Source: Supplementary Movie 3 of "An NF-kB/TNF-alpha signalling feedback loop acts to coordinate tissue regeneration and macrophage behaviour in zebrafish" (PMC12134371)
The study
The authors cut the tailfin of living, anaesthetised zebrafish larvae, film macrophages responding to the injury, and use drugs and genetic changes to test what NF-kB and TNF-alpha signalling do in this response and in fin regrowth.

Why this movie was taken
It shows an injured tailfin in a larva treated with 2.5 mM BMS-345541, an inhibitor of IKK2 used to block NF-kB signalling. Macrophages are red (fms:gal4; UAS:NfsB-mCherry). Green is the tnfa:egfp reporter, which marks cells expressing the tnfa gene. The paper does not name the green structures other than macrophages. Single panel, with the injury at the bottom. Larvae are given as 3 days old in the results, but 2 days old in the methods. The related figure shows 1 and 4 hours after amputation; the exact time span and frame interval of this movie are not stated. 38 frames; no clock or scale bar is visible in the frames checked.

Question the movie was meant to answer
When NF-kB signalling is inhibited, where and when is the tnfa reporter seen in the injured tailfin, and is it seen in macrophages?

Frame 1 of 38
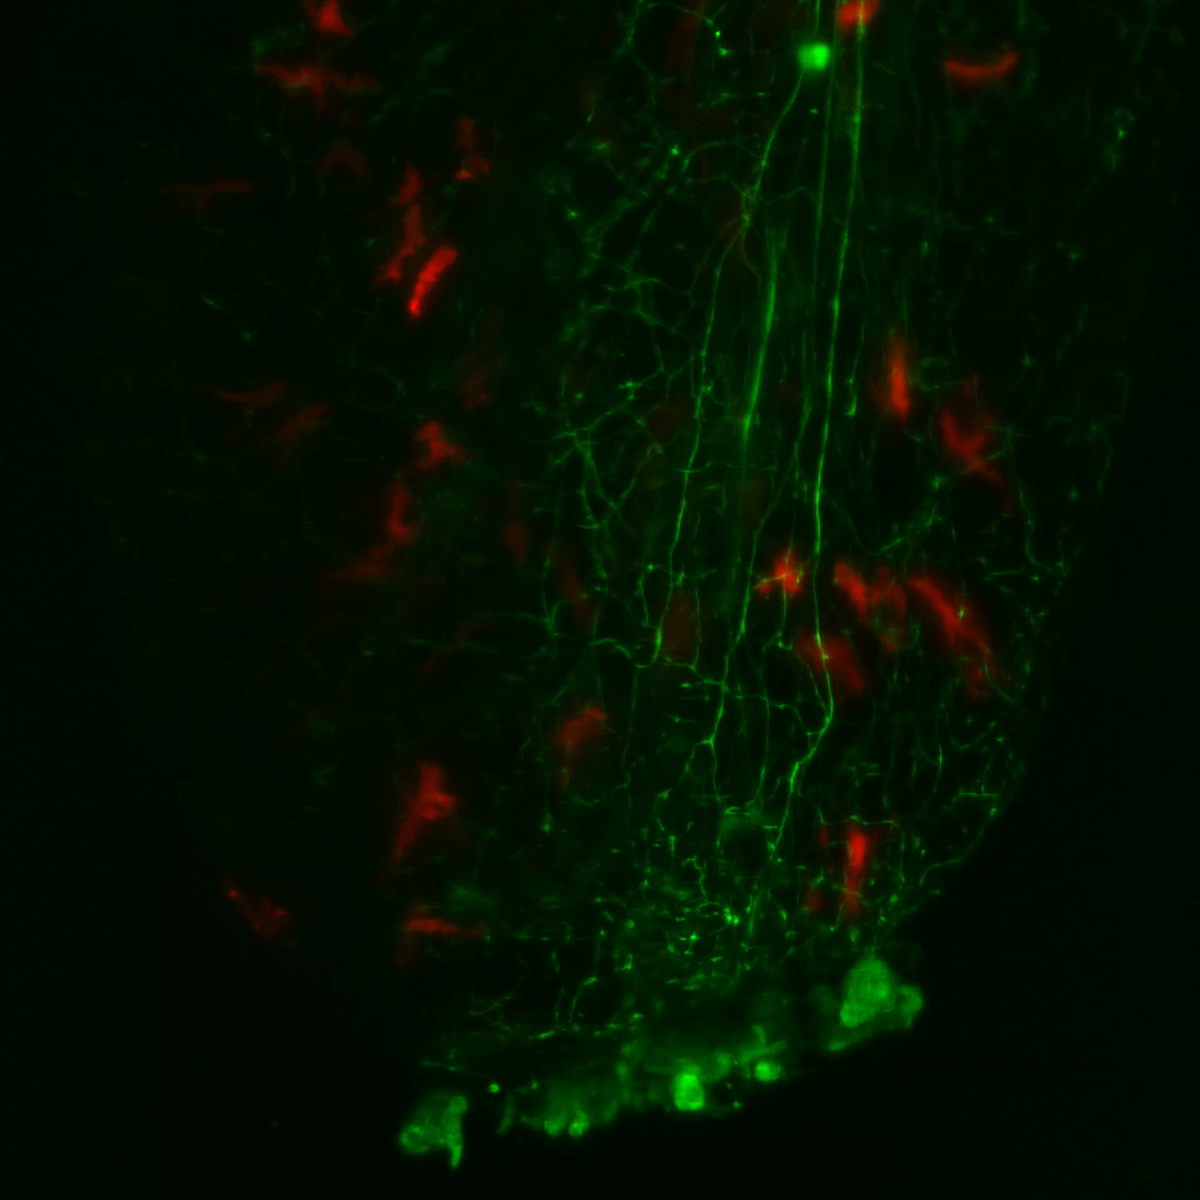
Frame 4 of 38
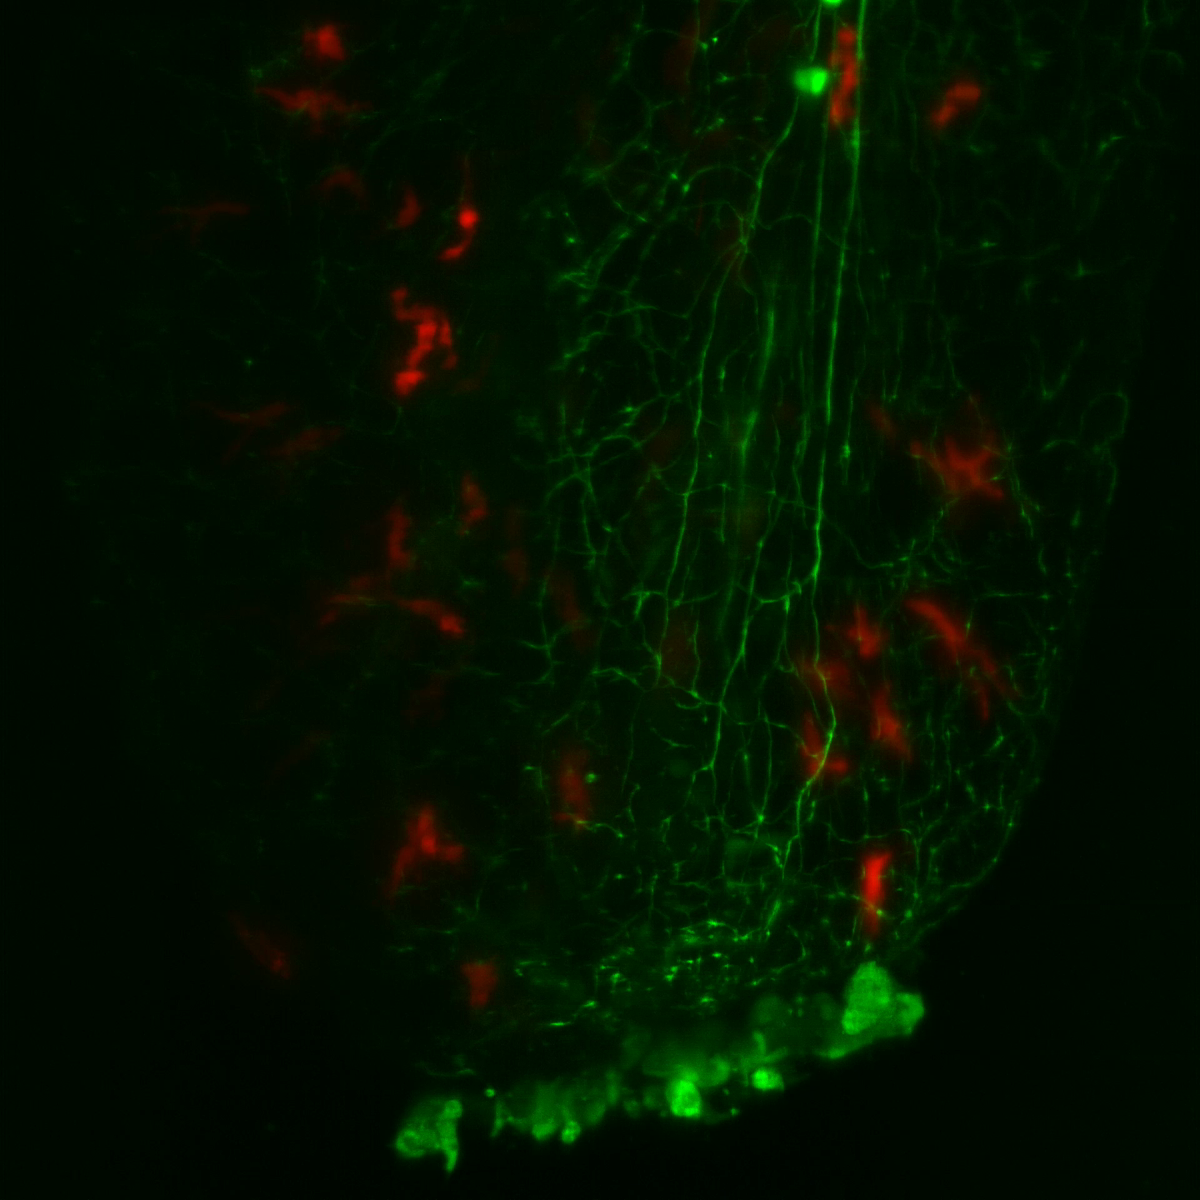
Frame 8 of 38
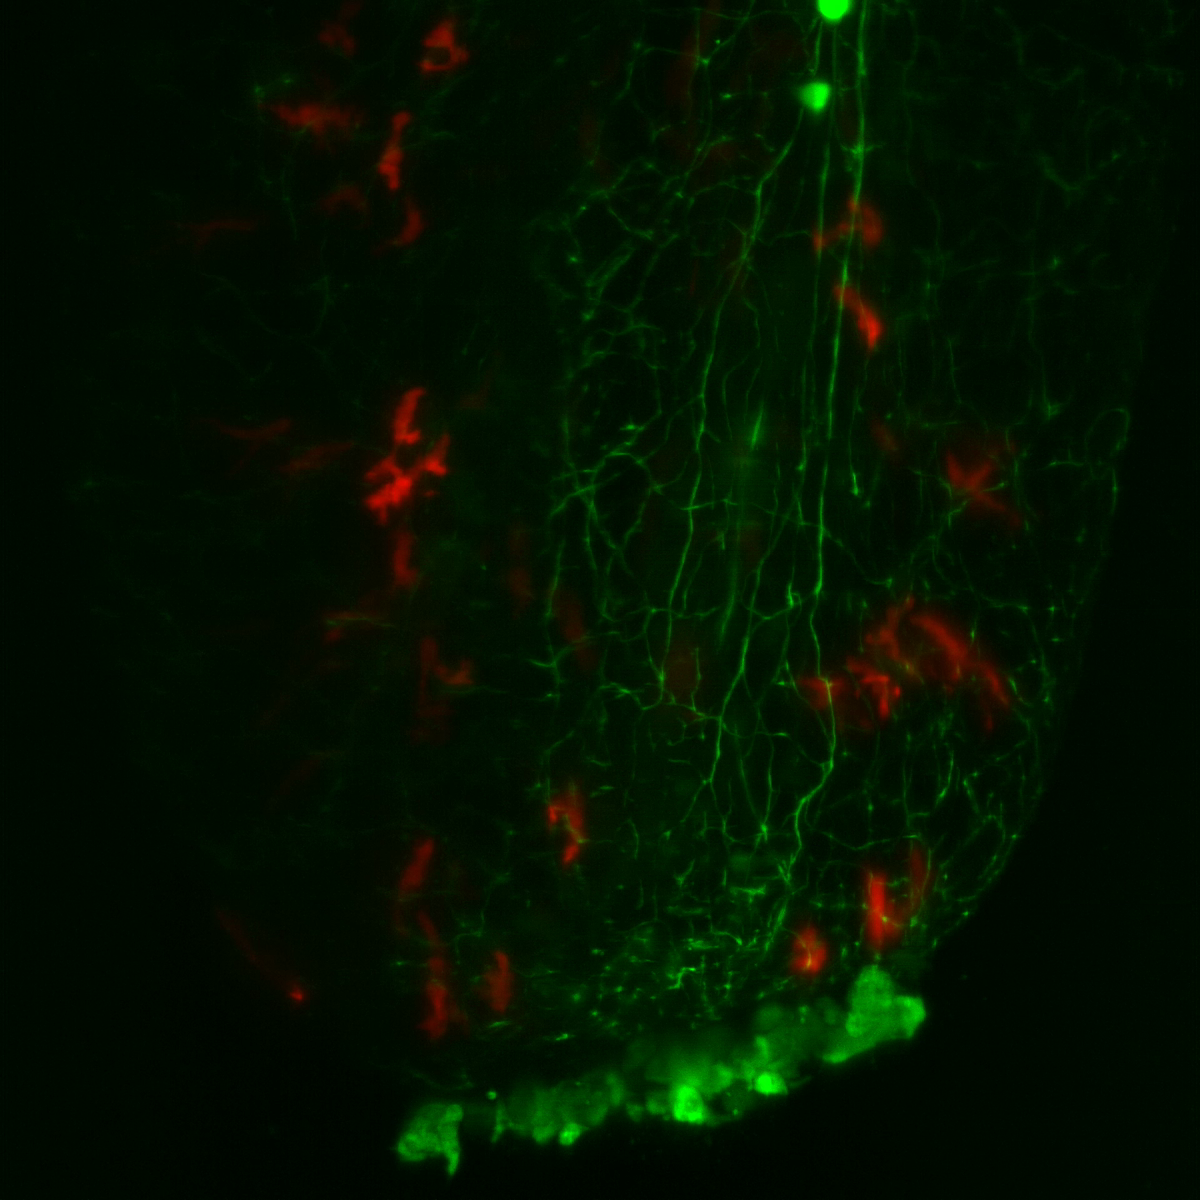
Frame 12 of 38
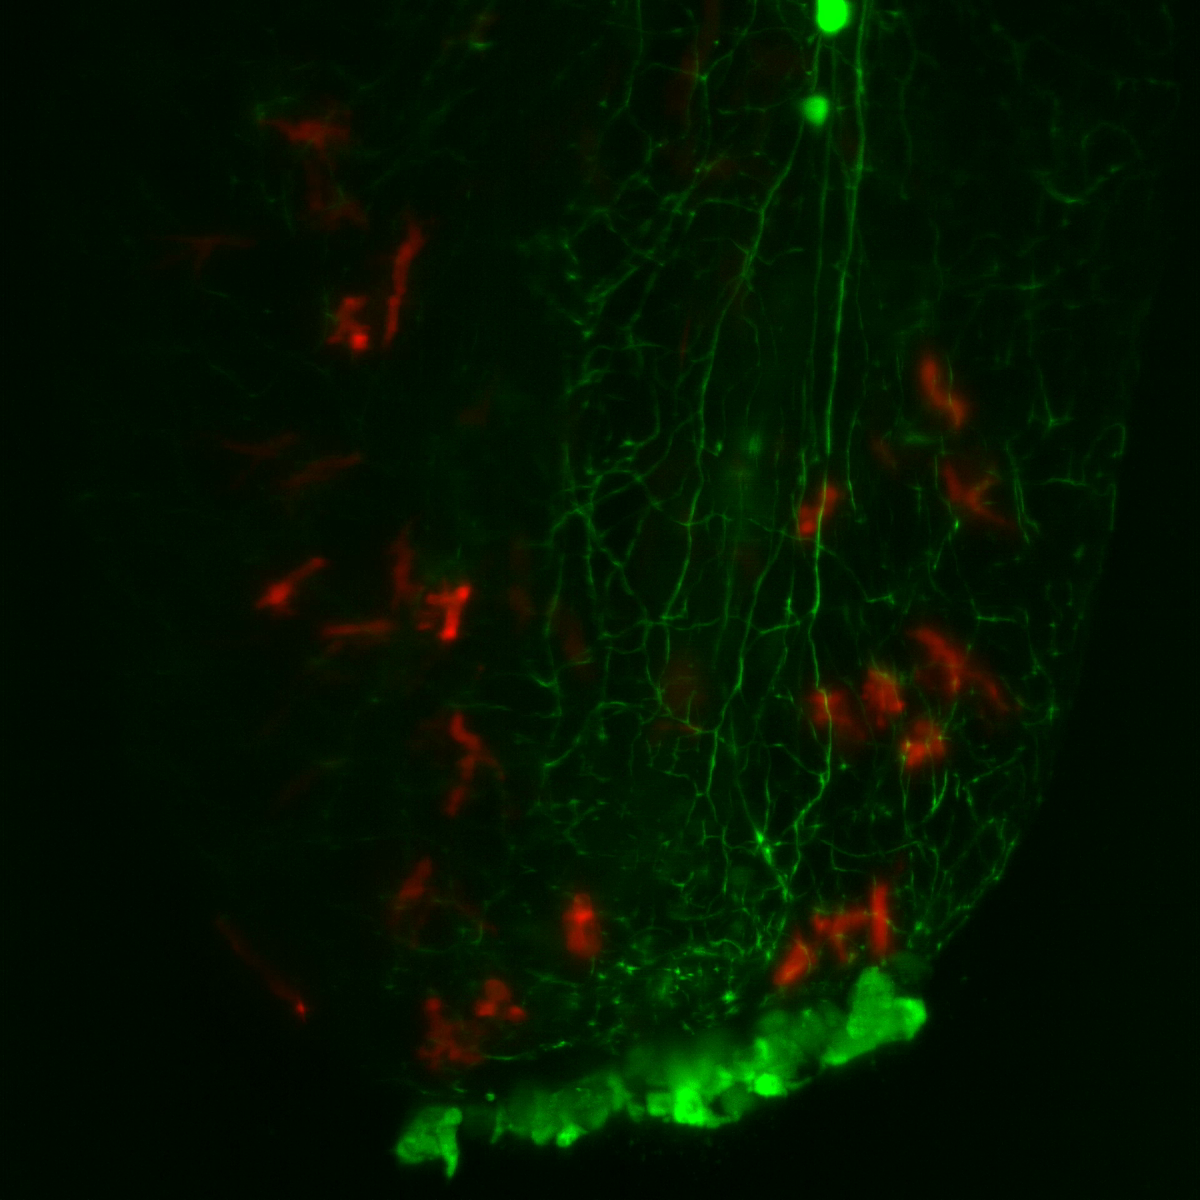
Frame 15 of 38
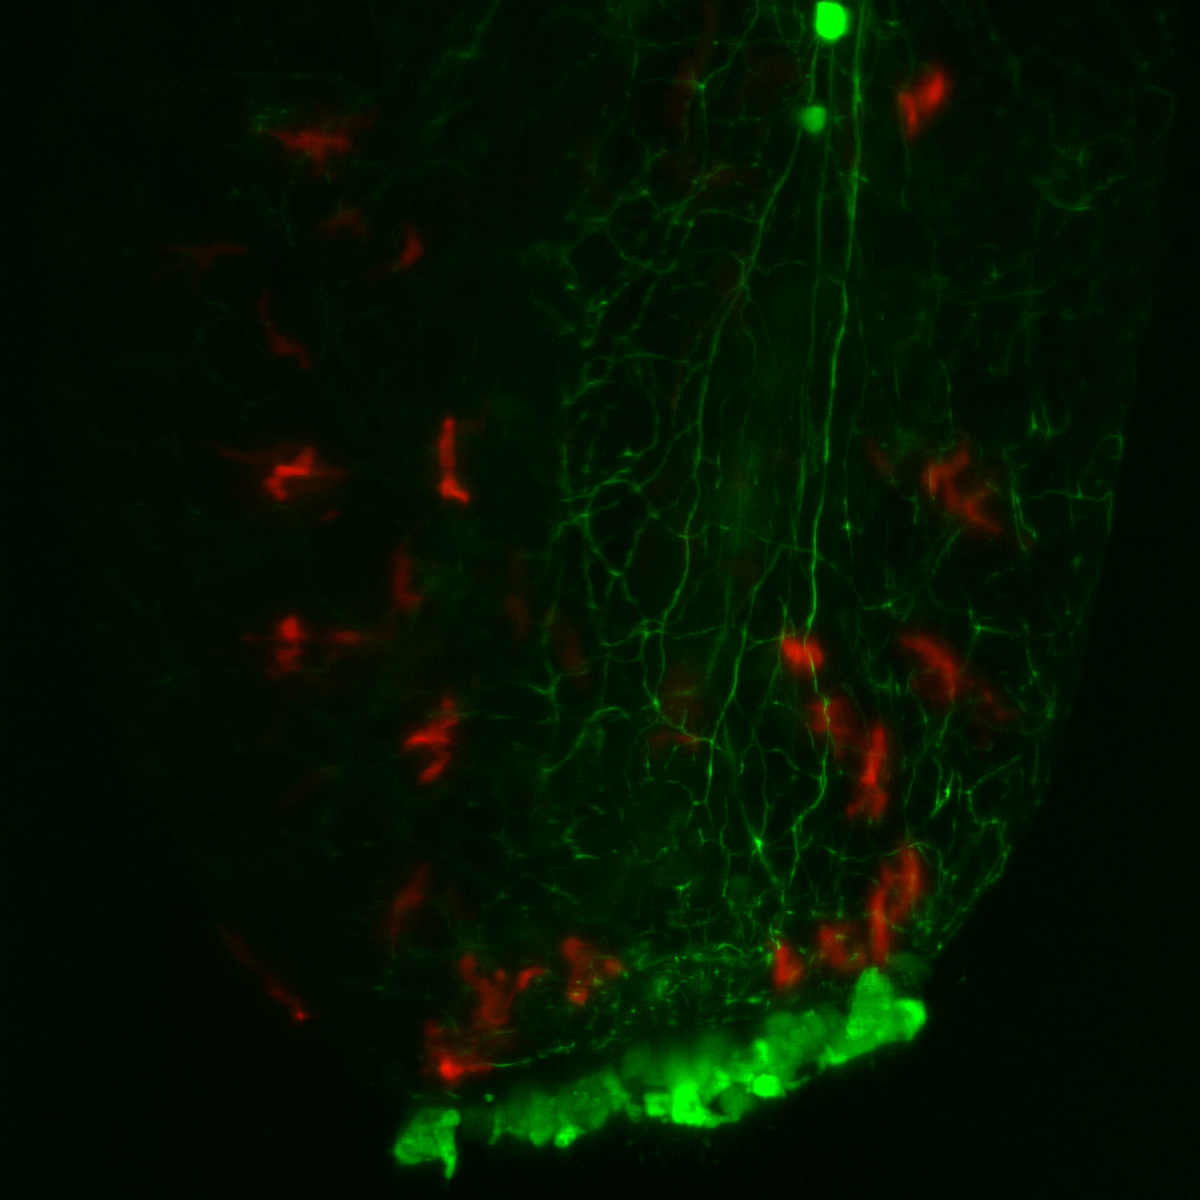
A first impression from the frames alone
Reporter signal at the wound surface climbs and fills the gaps between clumps despite IKK2 inhibition, while fibres dim. Frames show separate clumps joining into a bright continuous rim, mostly by about frame 18, while the rim hardly moves and the fibres fade, so a general gain in brightness does not explain it. Neighbouring macrophages remain without a cell-wide glow. Inference: surface cells may express tnfa through an IKK2-independent route, may accumulate GFP from earlier transcription, or may be dying cells with rising autofluorescence. Each would mean something different for where TNF-alpha comes from when NF-kB is blocked.

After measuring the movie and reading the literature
Cut-edge cells brighten in one drug-treated fin
In one injured zebrafish tailfin treated with a drug against NF-kB signalling, a row of cells at the cut that are not labelled as macrophages brightens in the tnfa reporter channel and joins into a band; this fits the paper's stain for tnfa RNA at the cut edge, but glow from damaged cells was not ruled out.

The cause of this glow is untested. Reporter-negative siblings, epidermal and death markers and a second treated larva would be needed, and none is in the paper's material. What follows concerns one animal.

When a larval fin is cut, skin at the edge contracts and macrophages gather behind it. Here, with an IKK2 inhibitor, the brightest green along the wound lies in a row of clumped cells on the cut, not in macrophages. The observation holds: 60 of 68 rim tiles brighten more than 1.5-fold, including 48 of the 49 that carry almost no red; four are flat or fall. Mean signal goes from 53 to 156 and gaps close by frame 20 while background is flat. Unsaturated pixels rise too, and fibres fade modestly. Macrophages clear of the rim show almost no green, with at most two faint positives per sampled frame; those touching the rim could not be scored.

Several measurements go against a simple story. The fin slides 80-109 px toward the nearly fixed rim, and this tracks brightness (r=0.99). Once sliding is nearly over, the median tile gains only 10% more. Yet sliding leads brightening, and the outer tiles, farthest from arriving tissue, rise most, though they start dimmer. Compaction probably helps without being the whole cause (15% as main cause).

A green rim is also present from frame 1 in both other tnfa reporter movies, untreated and JSH-23, but climbs strongly in neither. It is therefore not special to IKK2 inhibition, and its early presence suggests some damage glow or older GFP.

The paper's in situ shows tnfa RNA lining the cut at 3 hours with and without this inhibitor, and its text says expression persists throughout the wound blastema. Real expression by edge cells, probably epidermal, is my best reading (55%). Damage- or drug-related fluorescence remains at 25%; the stated dose is 2.5 mM, and the rimless NFKB:EGFP still with this drug argues only weakly against it. IKK2 independence is not shown, since inhibition was not demonstrated in these cells.

The paper's reporter figure counts only macrophages, and its BMS stills lack this bright rim, so this larva may be unusual. Edge RNA is already in print there. What is left is the live time course in cells not labelled as macrophages, which I did not find in the passages and abstracts examined.

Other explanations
1. Autofluorescence of damaged or dying cells, or drug-related fluorescence (about 25%). For: ragged clumps present at frame 1, also without the drug; stated dose 2.5 mM. Against: no matching red (weak; a green-only glow would not show there); the BMS-treated NFKB:EGFP still has no comparable clumpy rim, weak because that line labels skin and display scaling is unknown. Decisive control absent. 
2. Tissue compaction or depth change as the main cause (about 15%). For: the fin slides onto a nearly fixed rim and the curves match (r=0.99). Against: 39% of displacement is done by frame 7 versus 25% of brightening; distal tiles, farthest from the arriving tissue, rise more (median 4.8-fold, n=29) than the rest (2.6-fold), though distal tiles also start dimmer; between frames 25 and 38, when sliding is nearly over, the median tile gains only 10% more, which favours this rival somewhat. 
3. Stable GFP made earlier and still maturing: a variant of the best explanation, cannot be separated here. 
4. Labelled macrophages or red bleed-through (about 3%): red is near zero in 49 of 68 tiles; the others overlap macrophages late. Unlabelled leukocytes such as neutrophils are not excluded. 
5. Gain drift (about 2%): background steady, fibres fall.

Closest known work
Nearest: PMC12134371 (opened, the source): tnfa RNA along the cut edge with BMS-345541 at 3 hpa. Same place, gene and drug; left as new is only the live time course of the reporter channel in cells not labelled as macrophages, in one larva. PMC5596562 (opened, keyword passages): tnfa:eGFP-F after larval fin amputation, GFP-positive cells fall with pentoxifylline, and its Fig. 1 legend marks one GFP-positive cell apart from double-positive macrophages; no IKK2 block and no rim in those passages. PMC6602581 (opened, keyword passages): tnfa reporter in wound macrophages after transection or burn; no rim described there. PMC4521581 (keyword search of the text for epithelial or non-macrophage cells gave no match; abstract opening read): tnfa reporter in wound macrophages. PMC12861901 and PMC11361710: abstract openings only.

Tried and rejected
Gain drift (background flat), saturation (unsaturated pixels also rise), red bleed-through (49 of 68 tiles have almost no red), rim drift (small). 'Cells switch on one after another' was dropped: tile half-times spread only over frames 8-18. Macrophage score at red threshold 40 found no positives and missed faint yellow cells seen by eye; at 18 it finds some, but not all (for instance the one merged with a red cell at frame 26). The same score calls about 80-98% of red objects positive in S2 and S4, but these movies draw macrophages orange from frame 1, so colour mixing may inflate it and no comparison is made. S6 cannot test the rim.

